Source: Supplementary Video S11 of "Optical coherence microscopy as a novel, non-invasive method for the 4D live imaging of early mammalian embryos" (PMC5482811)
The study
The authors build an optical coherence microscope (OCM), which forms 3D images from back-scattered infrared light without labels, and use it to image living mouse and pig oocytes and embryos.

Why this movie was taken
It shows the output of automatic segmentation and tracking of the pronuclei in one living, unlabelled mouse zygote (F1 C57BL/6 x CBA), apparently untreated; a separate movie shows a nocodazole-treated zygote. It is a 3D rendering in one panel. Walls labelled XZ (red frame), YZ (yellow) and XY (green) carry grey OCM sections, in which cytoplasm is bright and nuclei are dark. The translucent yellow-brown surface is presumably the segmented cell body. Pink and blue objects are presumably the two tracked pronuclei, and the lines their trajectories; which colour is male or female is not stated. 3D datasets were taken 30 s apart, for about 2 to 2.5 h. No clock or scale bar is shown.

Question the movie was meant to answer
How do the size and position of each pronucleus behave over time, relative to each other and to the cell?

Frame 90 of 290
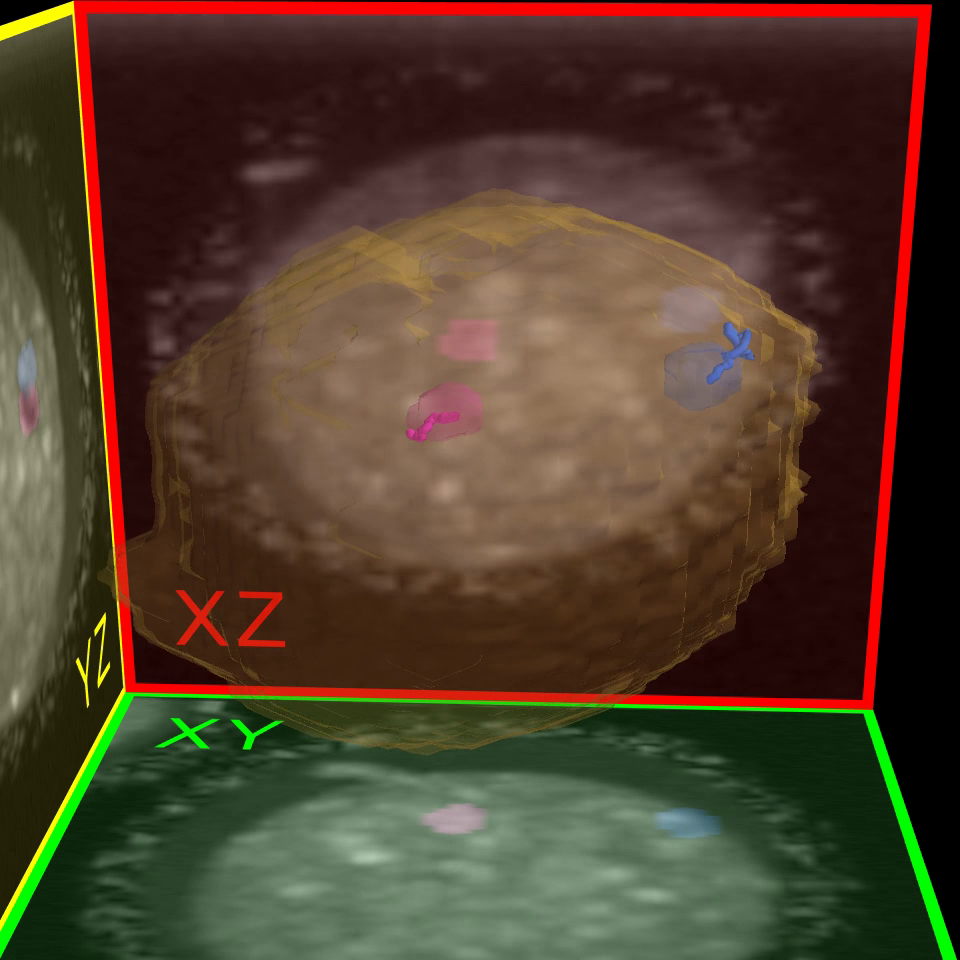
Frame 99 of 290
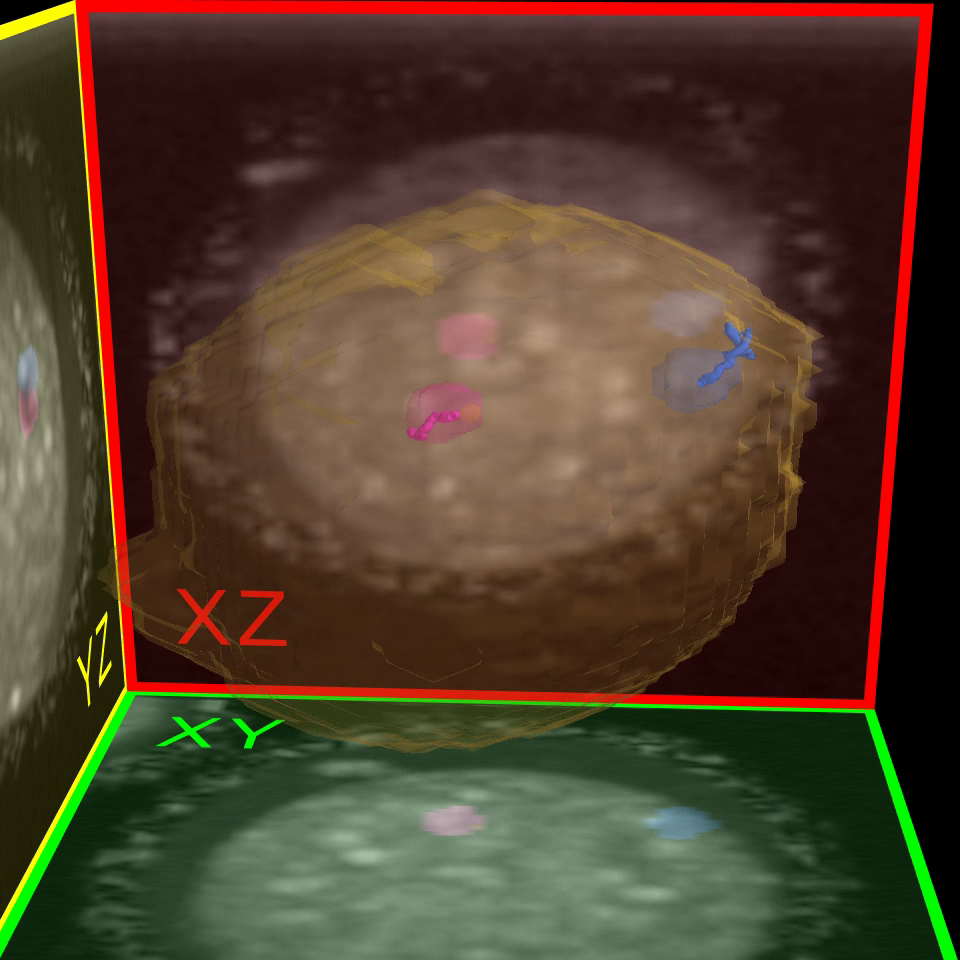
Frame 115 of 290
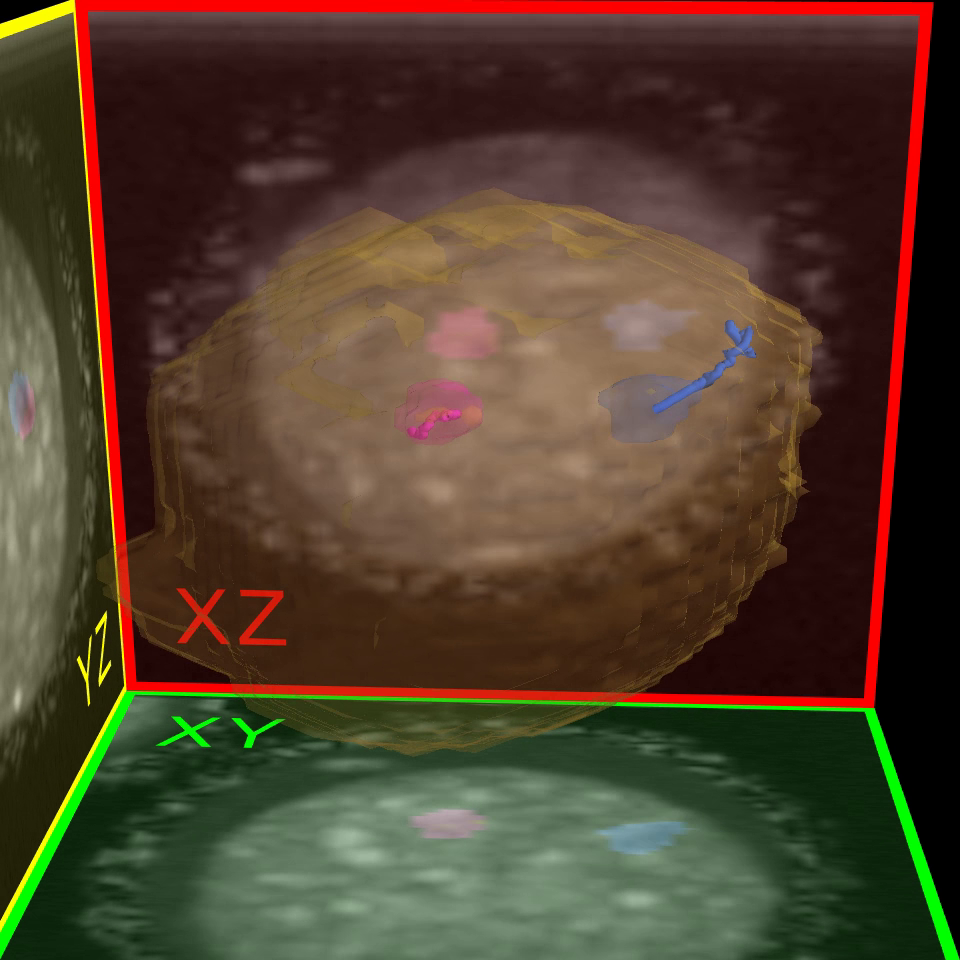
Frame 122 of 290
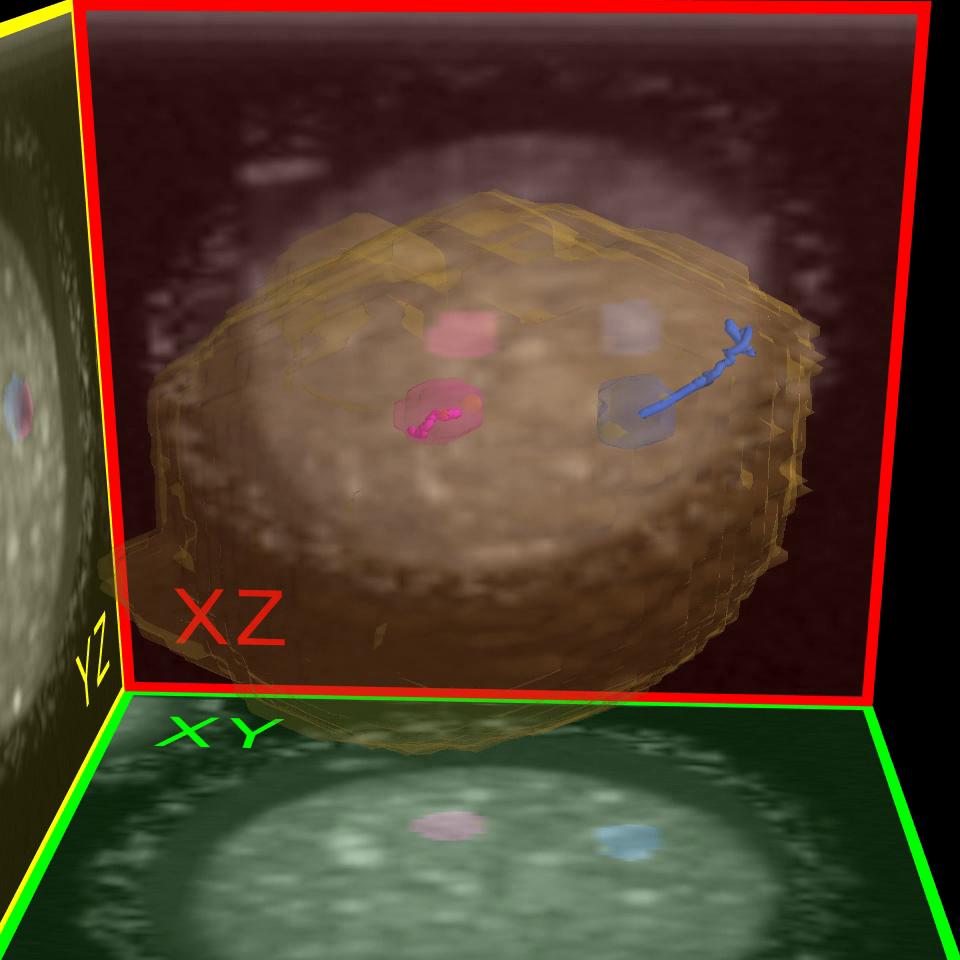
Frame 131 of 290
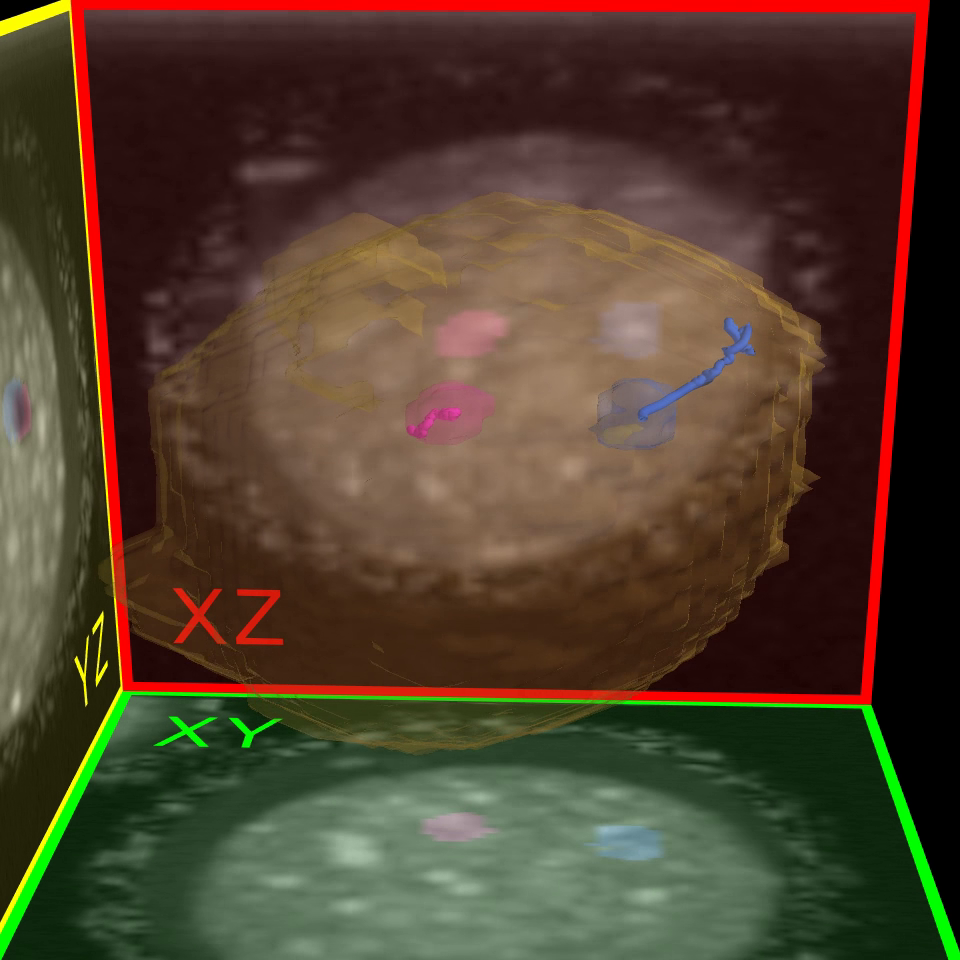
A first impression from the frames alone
The male pronucleus makes one fast, straight run off the cortex, trails a poorly scattering wedge, and stops when the wedge closes. Seen: the trajectory changes from a tangled fork at the cell edge to a nearly straight segment. The tracked body stretches toward the cortex by frame 108, rounds up by 122 and then hardly moves. The earlier notes, from companion sections of the same zygote, give about 11 µm at about 1 µm/min, a grey wedge open to the cell edge, and loss of the last cone remnant during the run. Known: in mouse the flattening cone and actin nucleators behind the male pronucleus start its migration (PMC7864974). Inference: the abrupt start and stop fit a push confined to the cortical zone, and the wedge may be the organelle-poor trace of that machinery (an actin-rich zone that excludes organelles) or a real infolding of the surface. A wedge visible without label would be a useful readout of the actin phase. This run is also faster than the average reported for the first half hour.

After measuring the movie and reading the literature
Sperm nucleus launches from the egg's edge
In one living mouse egg, the nucleus formed from the sperm crept inward, sped up to cover about 12 µm in about 11 minutes and halted, a launch that later work has explained, while the faint dark wedge behind it is short, brief and partly made by five-minute image averaging.

What could not be tested comes first: there is one untreated zygote, no actin or membrane label, no inhibitor that bears on launch, and no raw volumes. Cause and wedge content are therefore untested.

The mouse sperm nucleus swells inside a bulge, the fertilisation cone, and must leave the cortex to meet the female nucleus. The first reader saw a fast, straight run at frames 99-122, a stretched nucleus, and a grey wedge that closed as the run ended.

The run is real in this 1 of 1 zygote. In companion Video S10, the same cell, the male nucleus moves 11.9 µm in 11.5 min (1.04 µm/min, straightness 0.89), against 0.34 µm/min before and 0.03 µm/min after. A separate edge measurement agrees and the cell does not drift. The start is gradual from about frame 70; only the stop, near frame 120, is sharp.

Stretch and wedge are less secure. Each displayed volume averages ten volumes over five minutes, so a moving nucleus is smeared, and thresholding merges it with any dark zone behind. The dark channel is 11-13 µm deep, the nucleus 11-12 µm. Simulations without a wedge predict half-refill at frames 111-117 close to the surface. The unprojected section refills later, at about 122-124, which favours a real zone. The projected panel, once divided by flanking cytoplasm, refills at 116-117, which does not. One flank without a nucleus also dims around the section's step, a warning that display contributes. The bright-field outline is nearly smooth, arguing against a large infolding.

'Stops when the wedge closes' came out against: in the unprojected section the gap is only half filled after the nucleus has stopped.

The source paper contains the run without discussing it: Fig. 5c shows the steep fall in distance at 50-60 min, then a plateau. The biology is in PMC7864974: the flattening cone moves the nucleus in, then Spire- and Formin-2-dependent actin behind it launches it, without need for microtubules. 'Faster than average' compares a short peak with a 30-min mean; over 30 min this nucleus makes 0.25 to 0.61 µm/min against a published 0.38.

The nocodazole zygote shows no run (0 of 1), but its male nucleus is not seen in a cone, so it decides nothing. What remains is one label-free example of a known launch and an uncertain thin wedge.

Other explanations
1. Wedge is all averaging, section-plane change and thresholding (about 40%). For: 5-min mean, dimming flank and vanishing half-time excess, the authors' warning of an apparent surface cavity when the male pronucleus is near the border. Against: late refill in the unprojected section.
2. Real infolding of the surface (about 10%). For: notched OCM outline. Against: bright-field edge at the site stays at 42.6-43.2 µm at frames 108-112 where OCM is notched by 11-13 µm. One focal plane only, so a narrow fold elsewhere in depth is not excluded.
3. The wedge is the actin zone itself. Untested: no label, indistinguishable from any organelle-poor cap.
4. Microtubule or dynein pull. PMC7864974 finds the fast phase not slowed by nocodazole; untested here.
5. Tracking jump or drift. Excluded.
6. Closure of the wedge stops the run. Came out against: closure is finished after the stop, and near-coincidence arises in simulations without a wedge.

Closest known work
PMC7864974 (opened) is the nearest: same event in many labelled mouse zygotes, cone flattening then rapid detachment with actin nucleators behind, fast phase confined to the periphery; oil droplets beside the male pronucleus also moved in and then stayed put. Mean 0.38 ± 0.06 µm/min over the first 30 min. Differs: no label-free wedge in the passages read. Speed is not clearly different: here 0.25 (first 30 min) to 0.61 µm/min (best 30 min). Left as new: a speed profile of one unlabelled launch, and possibly a thin poorly scattering zone.
PMC5482811 (opened): the source.
PMC2746308 (abstract only): sperm chromatin induces cortical polarisation and a cone.
PMC7072840 (abstract only): review of microtubule mechanisms.

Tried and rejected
Track-tip pixels of the main movie: unstable on a perspective render. Undoing the sliding average: not run, because the displayed plane follows the nucleus and values are 8-bit compressed. First, constant-speed simulation: replaced by a free-speed fit with four nuclear diameters and fixed or moving cell edge, which weakened the projected-panel evidence and strengthened the unprojected. Drift: rejected. Nocodazole zygote as control: rejected. Abrupt start: rejected. Large infolding: not supported. Literature searches found nothing closer than PMC7864974.

